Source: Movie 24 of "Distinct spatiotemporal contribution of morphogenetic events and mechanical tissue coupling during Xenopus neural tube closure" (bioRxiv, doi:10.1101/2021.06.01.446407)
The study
The authors film living Xenopus laevis embryos during neural tube closure, and use cell tracking, knockdowns and light-controlled release of ATP to study the neural plate and the neighbouring surface ectoderm.

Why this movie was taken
It tests what happens when contractility is raised in the surface ectoderm. A neurula-stage embryo was kept in DMNPE-caged ATP (100 µM, added 1 hour before imaging); UV light (45 s) frees the ATP in chosen areas, and ATP is known from earlier work to induce contraction in this epithelium. The legend says the neuroepithelium is in the middle, surface ectoderm is to the right and left, and bright areas mark UV excitation. Single grayscale confocal view, 10X objective; the marker is probably membrane-GFP (stated for the companion experiment, not for this movie). Frame interval and scale are not given.

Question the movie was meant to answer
How do the surface ectoderm and neuroepithelium move before and after ATP is released in the surface ectoderm, and does anything change?

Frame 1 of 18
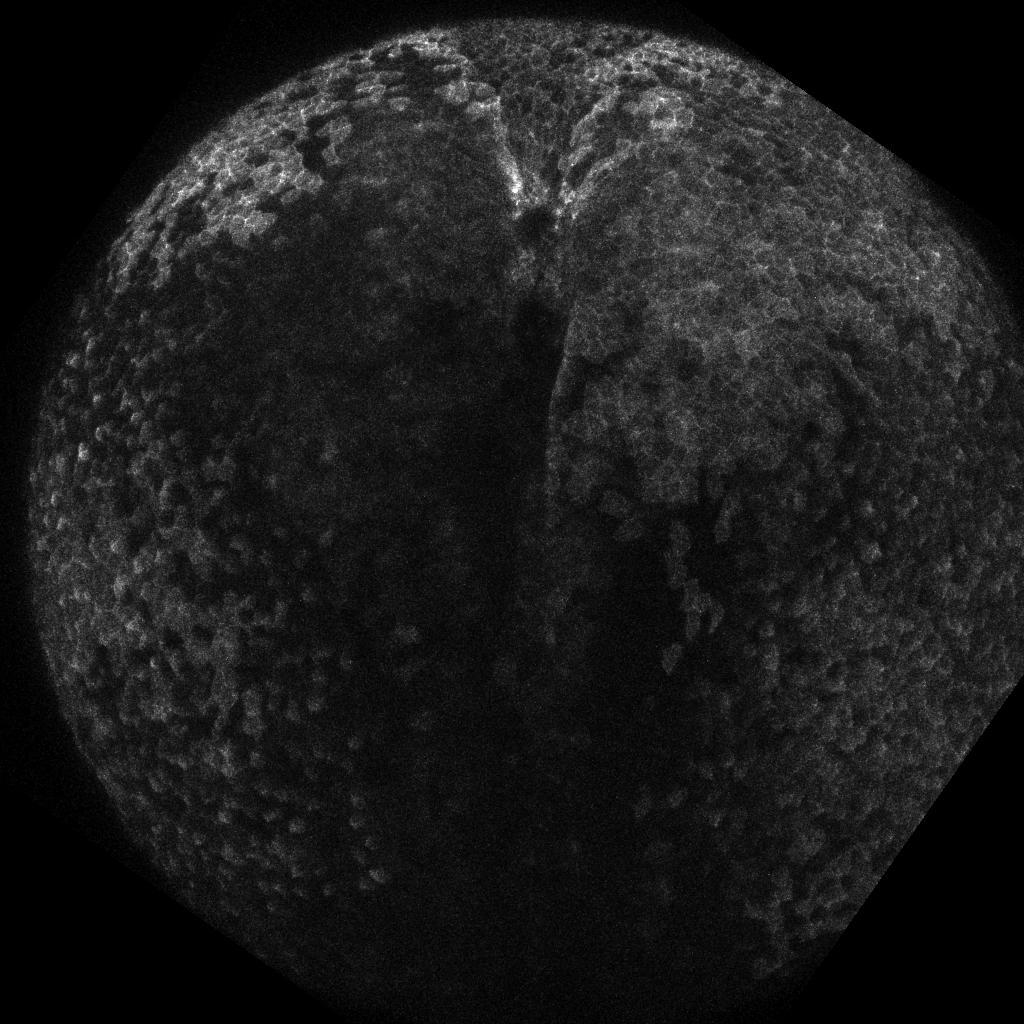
The neural plate of this living neurula is rolling up into a tube while the surface ectoderm on either side follows it toward the dorsal midline. In Xenopus generally, neuroepithelial cells drive much of this themselves: they intercalate toward the midline and constrict their apices through actomyosin, bending the plate and raising the folds. The surface ectoderm is attached at the fold borders, so it could help by advancing medially, or resist if its own tension rises. The experiment tests that coupling. Uncaged ATP should make the ectoderm contract, probably through purinergic receptors, calcium and myosin, and the question is whether the neuroepithelium then slows, stops or is pulled back.

Here closure is well under way but incomplete. The folds still flank an open, V-shaped stretch of plate at one end, probably the head end, and converge into a narrow midline groove along the trunk. The strong membrane signal along the V's edges fits folded, tightly packed cells seen partly side-on. Labelling is patchy, probably from mosaic expression and pigment, so the dim trunk midline is harder to read. No sharply bounded UV-bright areas appear in the ectoderm, so this is probably the state before ATP release; one frame cannot show movement.

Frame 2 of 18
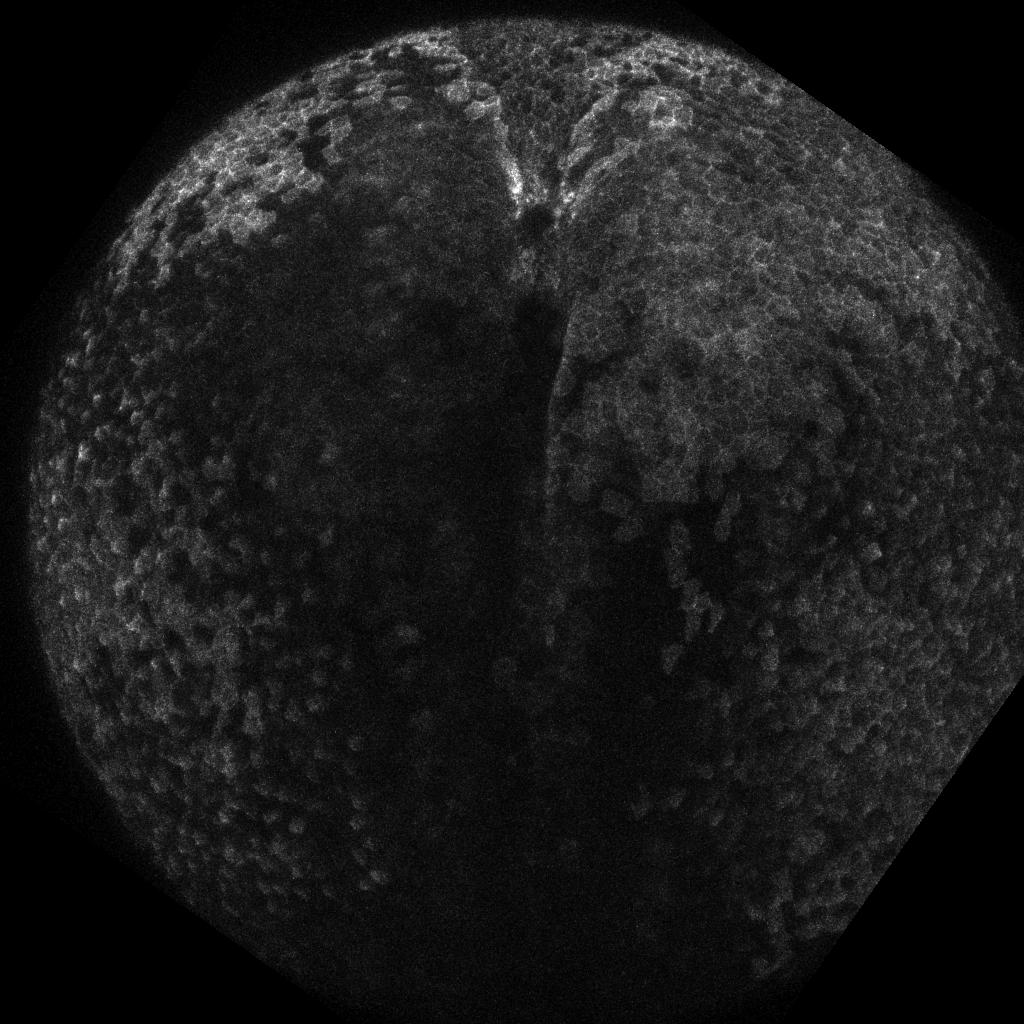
The neural folds and both flanks of surface ectoderm are already converging, slowly and in step, as expected if closure is running normally before any ATP is freed. The folds beside the open V draw together by roughly 1-2% of their separation, and the ectoderm on the two flanks closes on the midline by about 0.7% of the distance across the groove region. Each flank also slides toward the base of the V, probably the head end, farther than the plate itself does. The steps are a small fraction of a cell, so they are easily missed by eye.

The ectodermal cells move as a coherent sheet and keep their neighbours, which fits a sheet being drawn along by the closing plate, helping to advance it, or both; movement alone cannot separate these. Fine contrast in the outlines is unchanged, so no focal shift or junctional tightening needs explaining. No UV-bright areas are present.

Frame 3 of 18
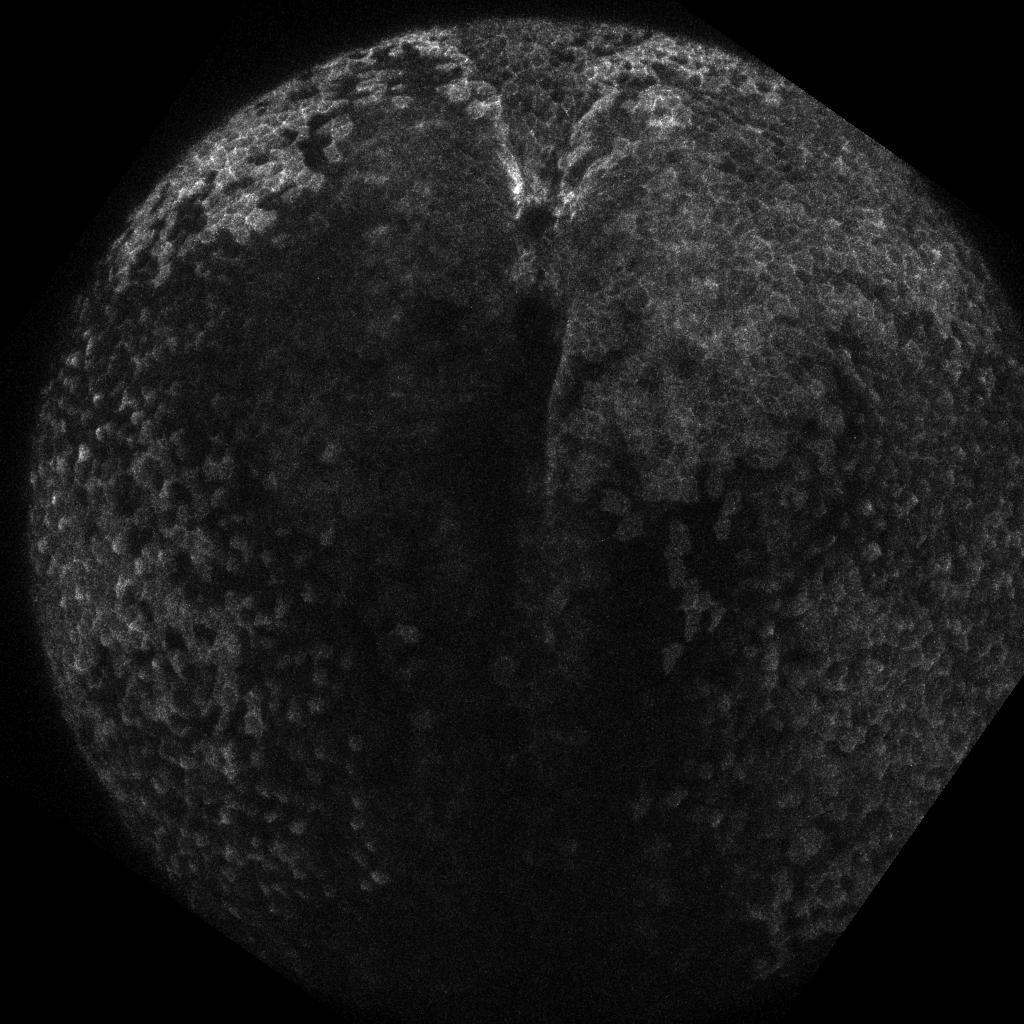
The surface ectoderm and neural folds keep converging, so the first step was part of a steady movement and not a single jolt. The two flanks come together by a further 0.9% or so of their separation, the folds beside the V narrow the opening again by about 1%, and both flanks slide another small step toward the base of the V. Farther back, the trunk ectoderm of the two sides also closes on the midline.

Matching motion on both flanks, in opposite directions across the midline, cannot come from drift of the whole embryo, which would carry both the same way. It fits ectoderm attached to folds that the neuroepithelium is pulling in. The outlines near the groove keep the same fine contrast as before, so neither focus nor junctions has visibly changed. With no UV-bright area yet, this is the moving baseline against which an ATP response must be judged: slowing or reversal would be the thing to look for.

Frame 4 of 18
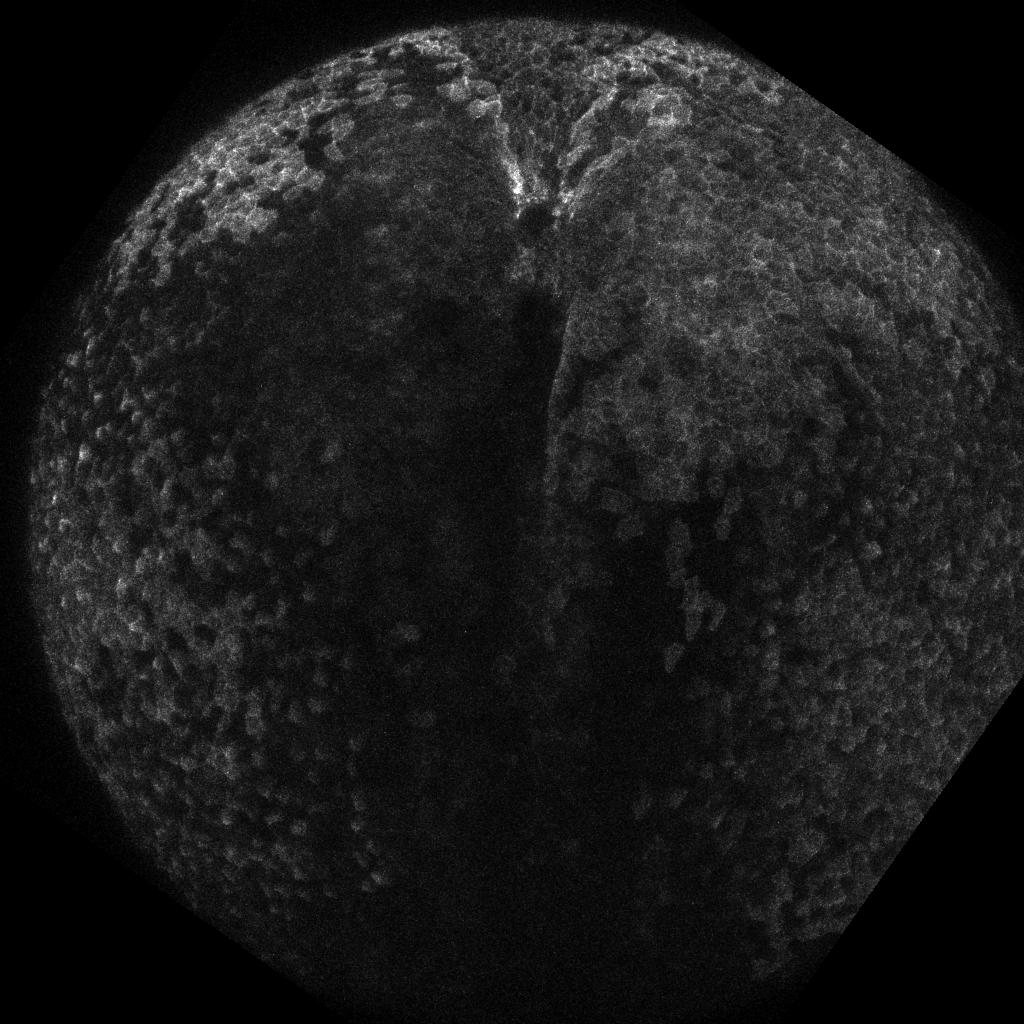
The two ectodermal flanks continue to move medially and toward the base of the V, while the folds beside the open plate approach each other a little more. The flanks close by about 0.6% of their separation, slightly less than in the last step, and their slide toward the head end continues at much the same pace. The plate moves the same way but less, so the ectoderm is gaining on the plate along the body axis.

That difference suggests the ectoderm is not a passive layer riding on the plate at every point; it could be spreading over the folding tissue, or the plate at the base of the V could be turning inward out of view. The labelled bridge of tissue behind the V has moved headward too, consistent with closure progressing from the trunk. No cells shrink or gather toward a local centre in the ectoderm, and no UV-bright area is visible, so this remains the pre-release baseline.

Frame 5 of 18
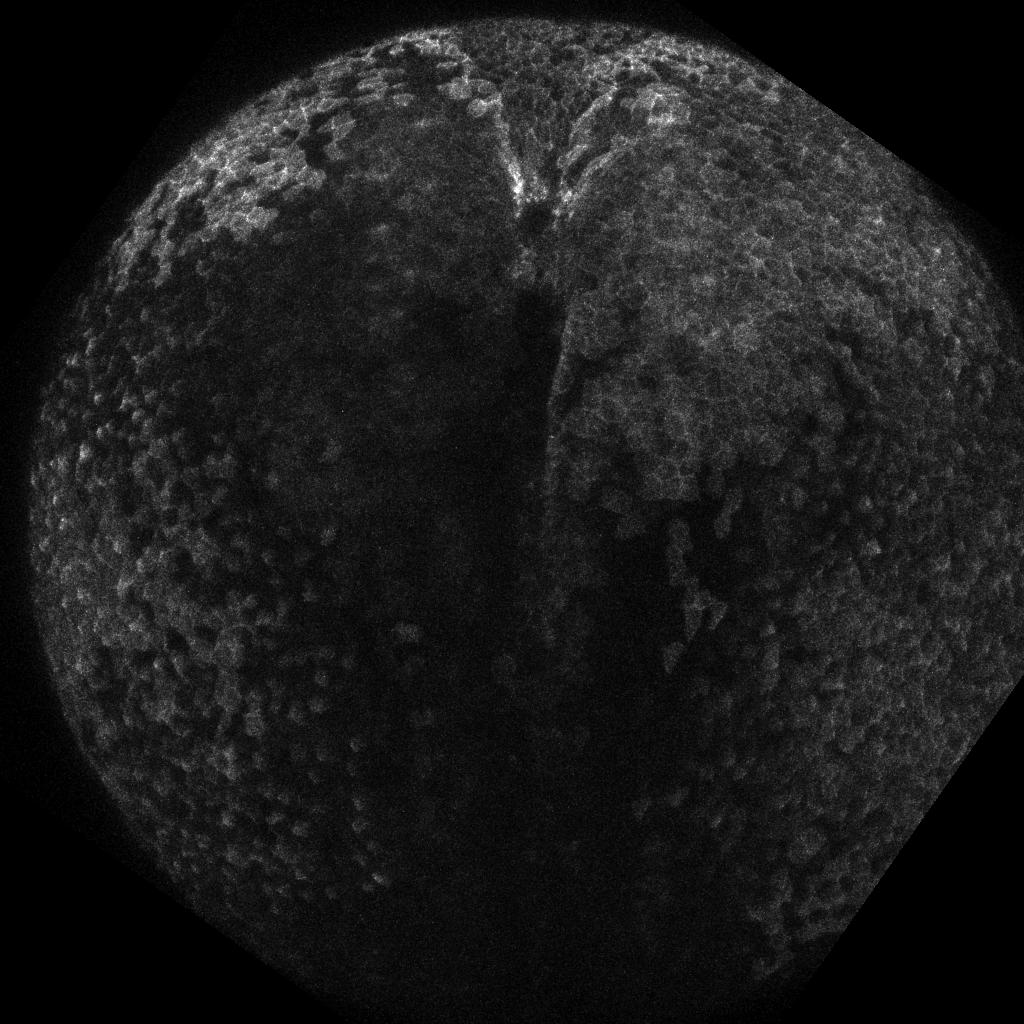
Convergence of the ectoderm is at its fastest so far: the two flanks close by about 1% of their separation in this step, with the larger share from one side, and both keep sliding toward the base of the V. The folds beside the open plate narrow the opening again, and the trunk ectoderm farther back also closes on the midline.

Over the four baseline steps the inner parts of the flanks have drawn together by about 3%, steadily and without reversal. Closure is therefore active in this embryo and measurable before ATP is freed, with the ectoderm and neuroepithelium moving together. The strip of ectoderm next to each fold has shortened slightly across the midline direction, as it would if tissue were being rolled into the folds, though cells narrowing there would look similar. The short furrow on one flank has not clearly deepened. No UV-bright area has appeared.

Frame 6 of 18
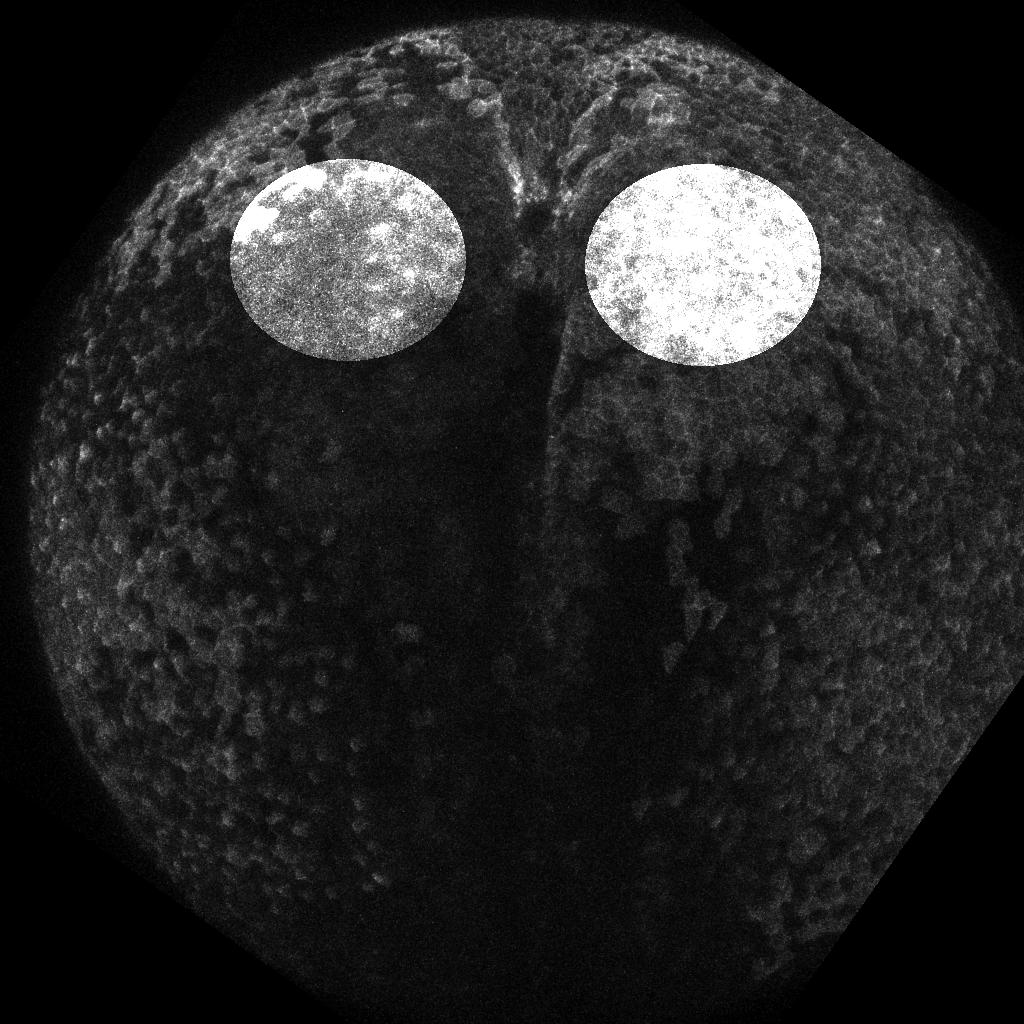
UV light is freeing ATP from its cage in two oval patches of surface ectoderm, one on each flank beside the base of the V and the upper trunk groove, while the plate between them is spared. This should raise ectodermal tension on both sides at once, just where the flanks were converging, and so test whether the ectoderm can oppose closure. The flare marks where the light went. Its unequal strength follows the patchier labelling of one flank and is not a measure of ATP dose.

This frame cannot show an early response or its absence, because all tissue outside the two patches is the same picture as in the previous frame. In other Xenopus embryos, epithelium perfused with cell lysate, whose main active components are ATP and UTP, begins to contract within 10-20 s and relaxes within about two minutes (PMC12516192). With 45 s of UV, part or all of a similar contraction could run during the exposure itself, out of view.

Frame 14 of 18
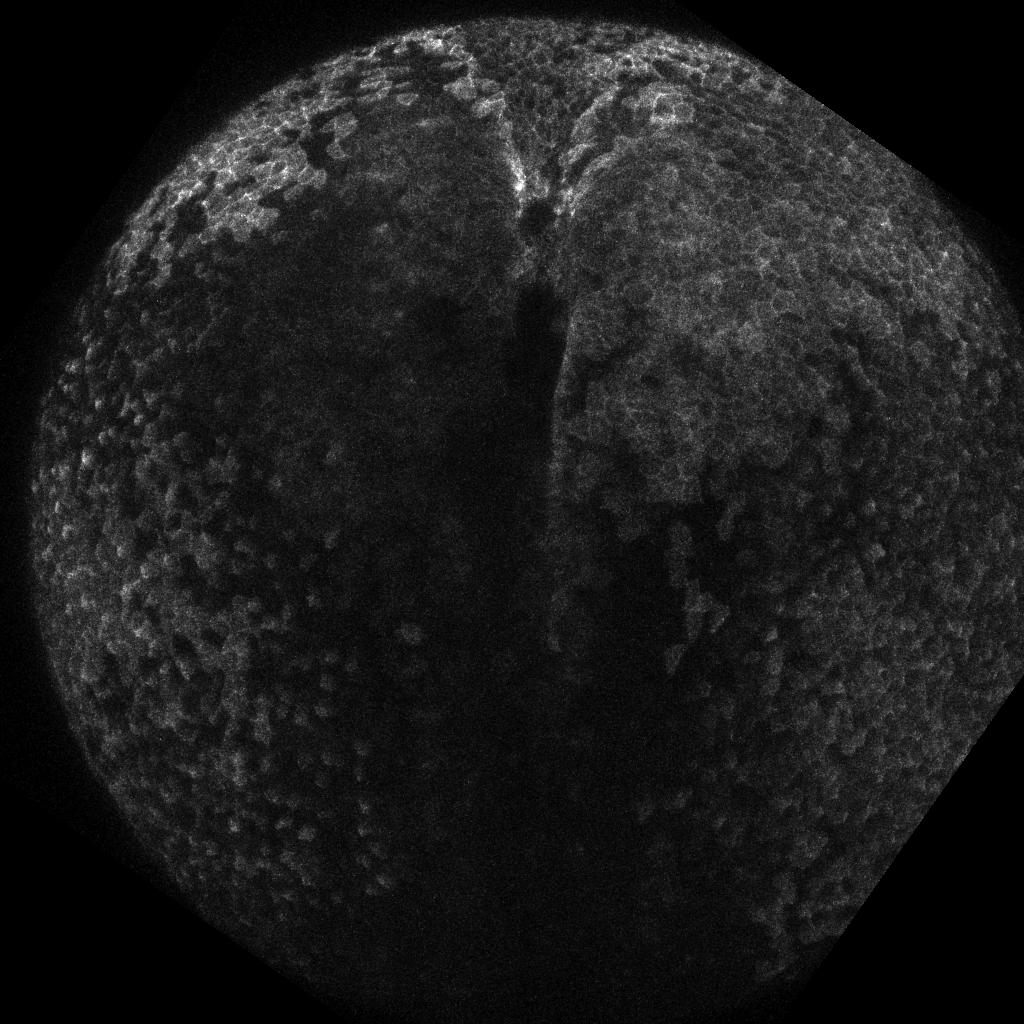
The exposed ectoderm has reversed: after converging throughout the baseline, the two flanks have moved apart across the midline in the first new view since UV exposure. The exposure picture was held unchanged until now, so the elapsed time is unknown. The inner parts of the flanks separate by about 1.5% of their distance, undoing almost half of the earlier approach. Their slide toward the head end has also stopped. The whole embryo shifted as well, but a common shift or rotation does not account for the two sides parting.

The upper folds still drew closer and the trunk flanks well behind the patches kept converging, so the reversal is centred on the level of the exposed ectoderm. That timing and place fit ATP-driven contraction pulling laterally on the folds. The contraction itself is not seen: the patches remain continuous and are not smaller than before, so it may have passed during the gap or lie farther out on the flank. A direct effect of UV cannot be excluded.

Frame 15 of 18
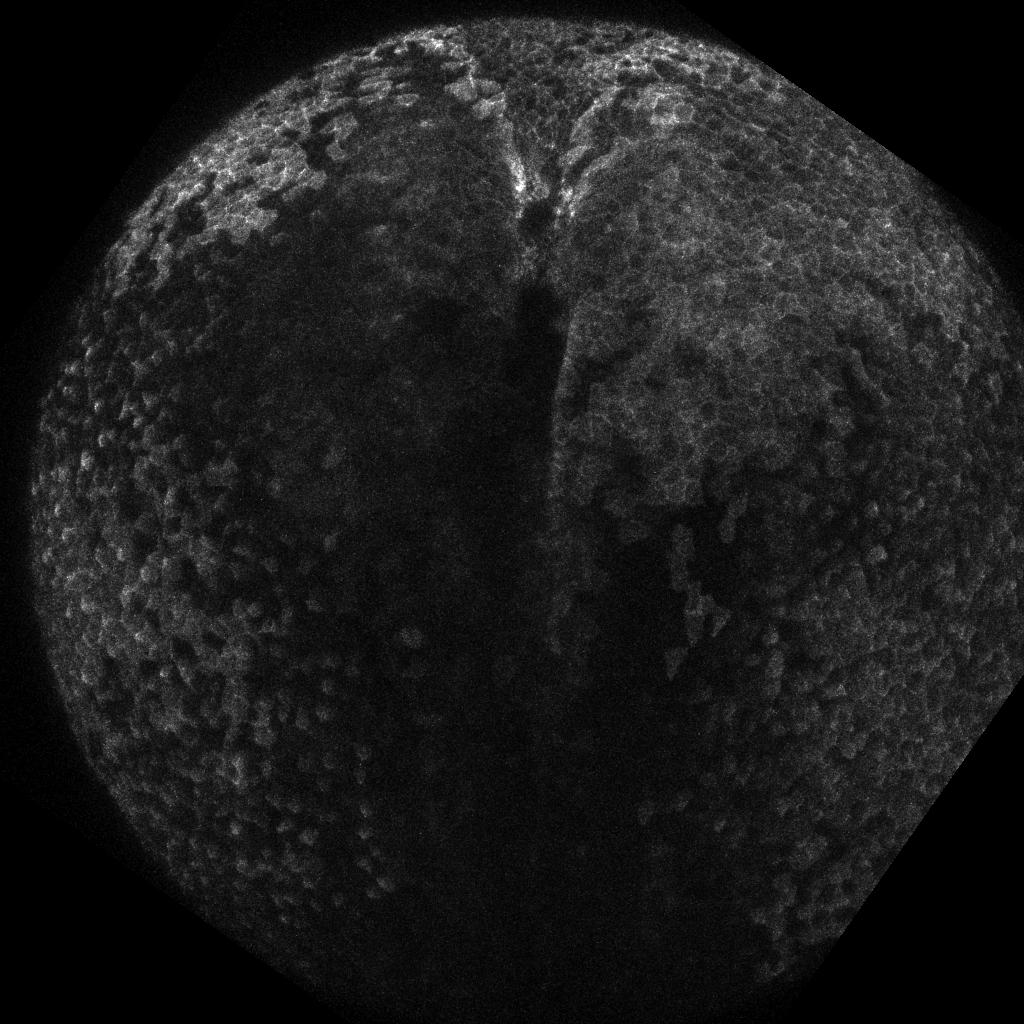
The ectoderm is still being drawn away from the midline, now with the two exposed flanks moving in opposite directions while the folds at the base of the V stay almost still. The inner parts of the flanks separate by another 1.6% of their distance, and both flanks and the trunk ectoderm behind them slip tailward, the reverse of their baseline slide. Because the midline holds still, this step is a true retraction and not a sideways drift of the embryo.

The strip between each fold and the neighbouring patch lengthens, as it should if the lateral ectoderm pulls and the folds resist. That shows the sheet is mechanically continuous with the folds. The upper folds still approach each other slightly, so the neuroepithelium has not been pulled open there. The patches do not shrink, leaving it unclear which cells are pulling; contraction farther out, or recoil of a sheet that had been stretched medially, would both fit.

